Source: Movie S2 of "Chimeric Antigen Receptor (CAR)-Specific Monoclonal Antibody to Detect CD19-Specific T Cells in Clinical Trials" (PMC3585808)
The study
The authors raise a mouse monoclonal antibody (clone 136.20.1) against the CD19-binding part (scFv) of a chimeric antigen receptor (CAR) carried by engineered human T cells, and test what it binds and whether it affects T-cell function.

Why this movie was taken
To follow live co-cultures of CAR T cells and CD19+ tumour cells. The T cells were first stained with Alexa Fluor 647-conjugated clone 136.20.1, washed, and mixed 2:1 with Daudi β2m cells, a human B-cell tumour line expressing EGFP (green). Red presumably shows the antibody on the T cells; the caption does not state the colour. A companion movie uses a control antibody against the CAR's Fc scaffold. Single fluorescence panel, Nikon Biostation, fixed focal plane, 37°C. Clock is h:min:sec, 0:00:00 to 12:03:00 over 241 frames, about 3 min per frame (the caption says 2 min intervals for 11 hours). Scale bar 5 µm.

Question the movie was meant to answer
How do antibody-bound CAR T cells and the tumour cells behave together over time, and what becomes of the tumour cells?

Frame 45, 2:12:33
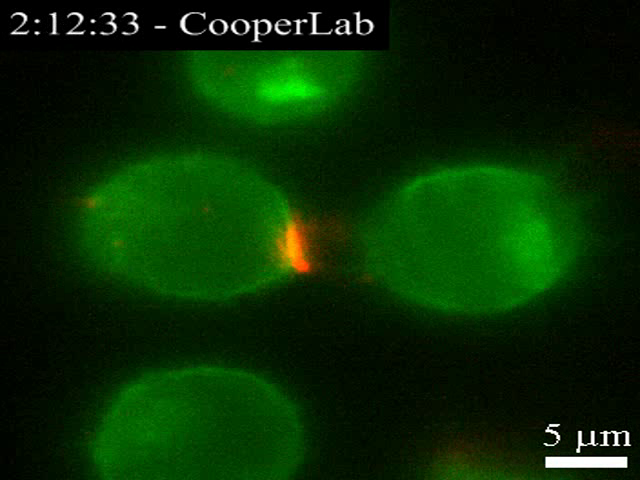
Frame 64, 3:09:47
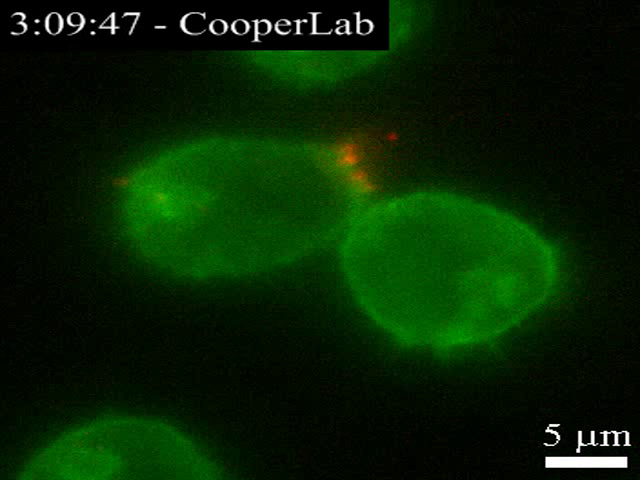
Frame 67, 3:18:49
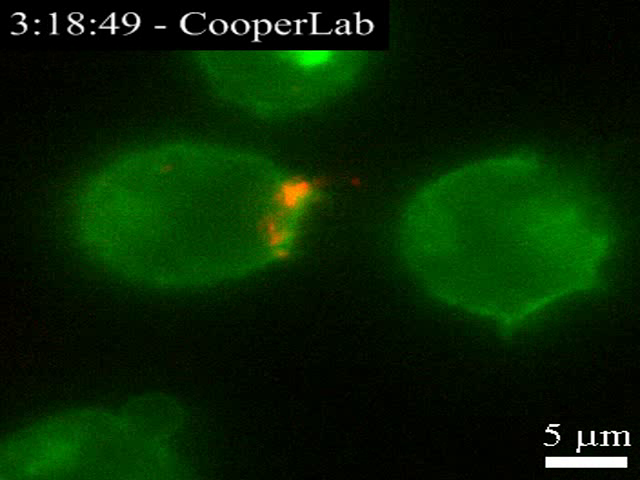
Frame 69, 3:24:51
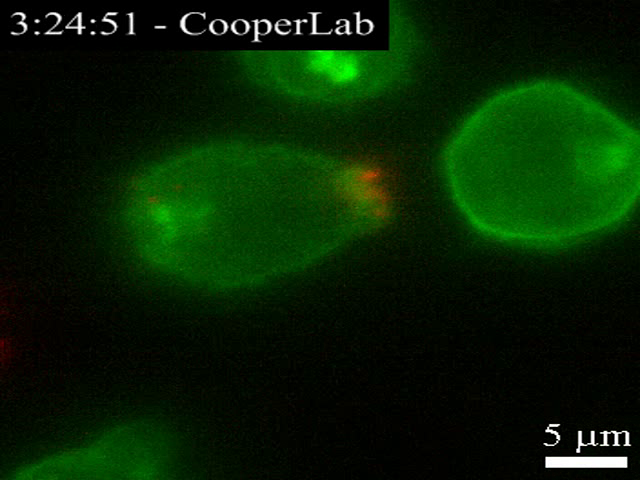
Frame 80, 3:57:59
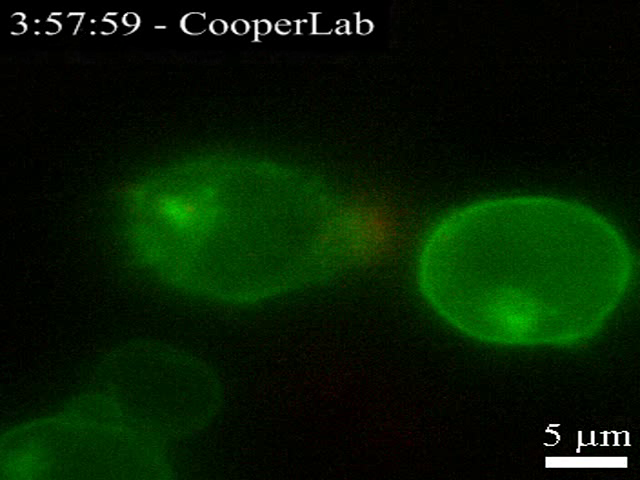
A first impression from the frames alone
The held tumour cell stays polarised, with its EGFP patch at the pole away from the CAR contact. Seen: from about 2:03 to 5:49 the target's EGFP patch lies on the side away from the clone 136.20.1 plate, even as the cell changes length, tapers and is bumped by its neighbour. The Daudi cell often narrows toward the label, so it looks like a polarised cell with a tail at the contact. Known: T cells orient their centrosome and granules toward the target; the target's own organisation is studied much less. Inference: if the patch is Golgi or recycling endosomes, the tumour cell may be organised away from the killer by traction, by CD19 and cytoskeletal signalling, or by retreat. This orientation coincides with the long bleb-free period. From about 6:52 the label lies beside the patch, and the sphere later forms near that side.

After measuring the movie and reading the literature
Tumour cell's bright patch faces away from T cell
In 2 of 3 tumour cells measured while touching an engineered T cell, one of them for almost four hours, a bright inner patch sat on the side away from the contact, but unheld cells also have an off-centre patch, so it is untested whether the T cell caused the arrangement.

A killer T cell is known to point its secretory machinery at its victim. The first reader looked at the victim: one tumour cell, held for hours by a labelled CAR contact, seemed to keep a bright EGFP patch at the far pole.

What cannot be tested comes first. The files hold no organelle marker, no target lacking CD19 and only three measurable conjugates. The interval when the label moved round the cell could decide whether the patch followed, but its patch angles are scattered even after red is excluded.

The observation itself holds, in one cell. After correcting the stretched picture, the patch-to-label angle over 2:03-5:49 has a median of 159 degrees and exceeds 120 in 57 of 58 usable frames. A second segmentation gives 151 degrees and 70 of 76. The dark area, presumably the nucleus, lies toward the contact. Patch and label tend to swing together, with slopes of 0.26-0.66 depending on method. The cell is round before contact and lengthens modestly afterwards. From 5:52 the opposition falls to about 90-100 degrees as other cells crowd in.

These frames are one lasting orientation: shifting the records in time hardly changes the angle. The patch was there before contact, and unheld cells have one equally off-centre. In the companion movie one target is antipodal, 155-174 degrees in nine of nine frames, and the other is side-on, 97-126 degrees. That makes two of three measured conjugates; a published still looks antipodal by eye.

One result favours a real effect. Over the same frames the held patch is much steadier than its neighbour's (resultant 0.95 versus 0.67). But the neighbour is a single cell, moves and changes focus more, and may touch dim T cells. Its patch too lay away from the held cell for about an hour before drifting round.

The orientation is not shown to protect. The antipodal target in the companion movie condenses within about half an hour. Antibody block is only a weak alternative for the long survival: washed antibody lowers Daudi lysis slightly in Fig S7.

The best reading is ordinary lymphoma anatomy, with the contact on the nuclear side and the pair partly turning together; active orientation remains possible. The paper's passages report engagement without lysis and nothing on target orientation. The nearest work I opened shows Golgi and MTOC of attacked astrocytes moving toward the T cell. What is left as new is one long record of the opposite arrangement, cause untested.

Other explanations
1. The contact orients or stabilises the target (traction, CD19 or cytoskeletal signalling), about 28%. For: 2 of 3 measured conjugates antipodal; steadier axis than one neighbour; elongation appears after contact. Against: the patch pre-exists; third conjugate side-on; one neighbour is a weak control because it also touches, focuses and moves differently and may touch dim T cells. That neighbour's patch also lay away from the held cell and label at first (154 then 134 deg, frames 60-79) before drifting to 14 deg, so temporary opposition needs no labelled plate on that cell.
2. T cells settle at the nucleus-side pole or a tail of the B cell, about 10%. For: label went from about 170 to about -20 deg before settling. Against: rotation of the tumour cell would look the same; no tail marker.
3. Artefact (red bleed, stretch, focus, masking), about 2%. Two segmentations agree and the patch is plain by eye.
4. The orientation protects the target: not supported. 1 of 1 S1 targets with this orientation condenses within about half an hour. Antibody block is an alternative cause of the bleb-free hours, but weak: in Fig S7 washed antibody at 250 ug/mL lowers Daudi lysis only slightly (about 57 to 50% at 20:1). Why this cell lasted is untested.

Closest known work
Nearest: PMC2496894 (opened by keyword): astrocytes attacked by T cells move Golgi and MTOC TOWARD the synapse. Same topic, a target's own organelle polarity; opposite direction, other cell type, real markers and many synapses.
PMC11458426 (opened by keyword): cancer cells with an actin response to NK cells enrich CD63 at the synapse 7.8-fold; without it 1.1-fold. Toward or near-even, not away.
PMC8181408 (opened by keyword): CLL B cells polarise actin to the NK synapse and resist lysis. Closest cell type; actin, not a patch.
PMC4312978 (opened by keyword): effector centrosome review; passages seen do not describe the target's axis.
PMC6401660 (abstract only): B-cell centrosome moves toward antigen contact.
Left as new: one lymphoma cell followed for 3 h 46 min with its patch opposite a CAR contact. Not found in 7 searches of open PMC, which is a limited search.

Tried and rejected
- First angle pass sometimes picked the red plate as the patch; those frames were removed by red/green ratio.
- Tapering could shift the centre and fake co-variation; repeated with a far-arc circle and a centre-free axis, weaker but present.
- My earlier by-eye reading that the S1 upper-left target was reversed was wrong: measured, it is side-on (97-126 deg).
- Frames 17-38 re-measured with red excluded: still unreadable.
- Tracking after about frame 127 failed in the crowd; those numbers are not used.
- The protective link was rejected by S1.

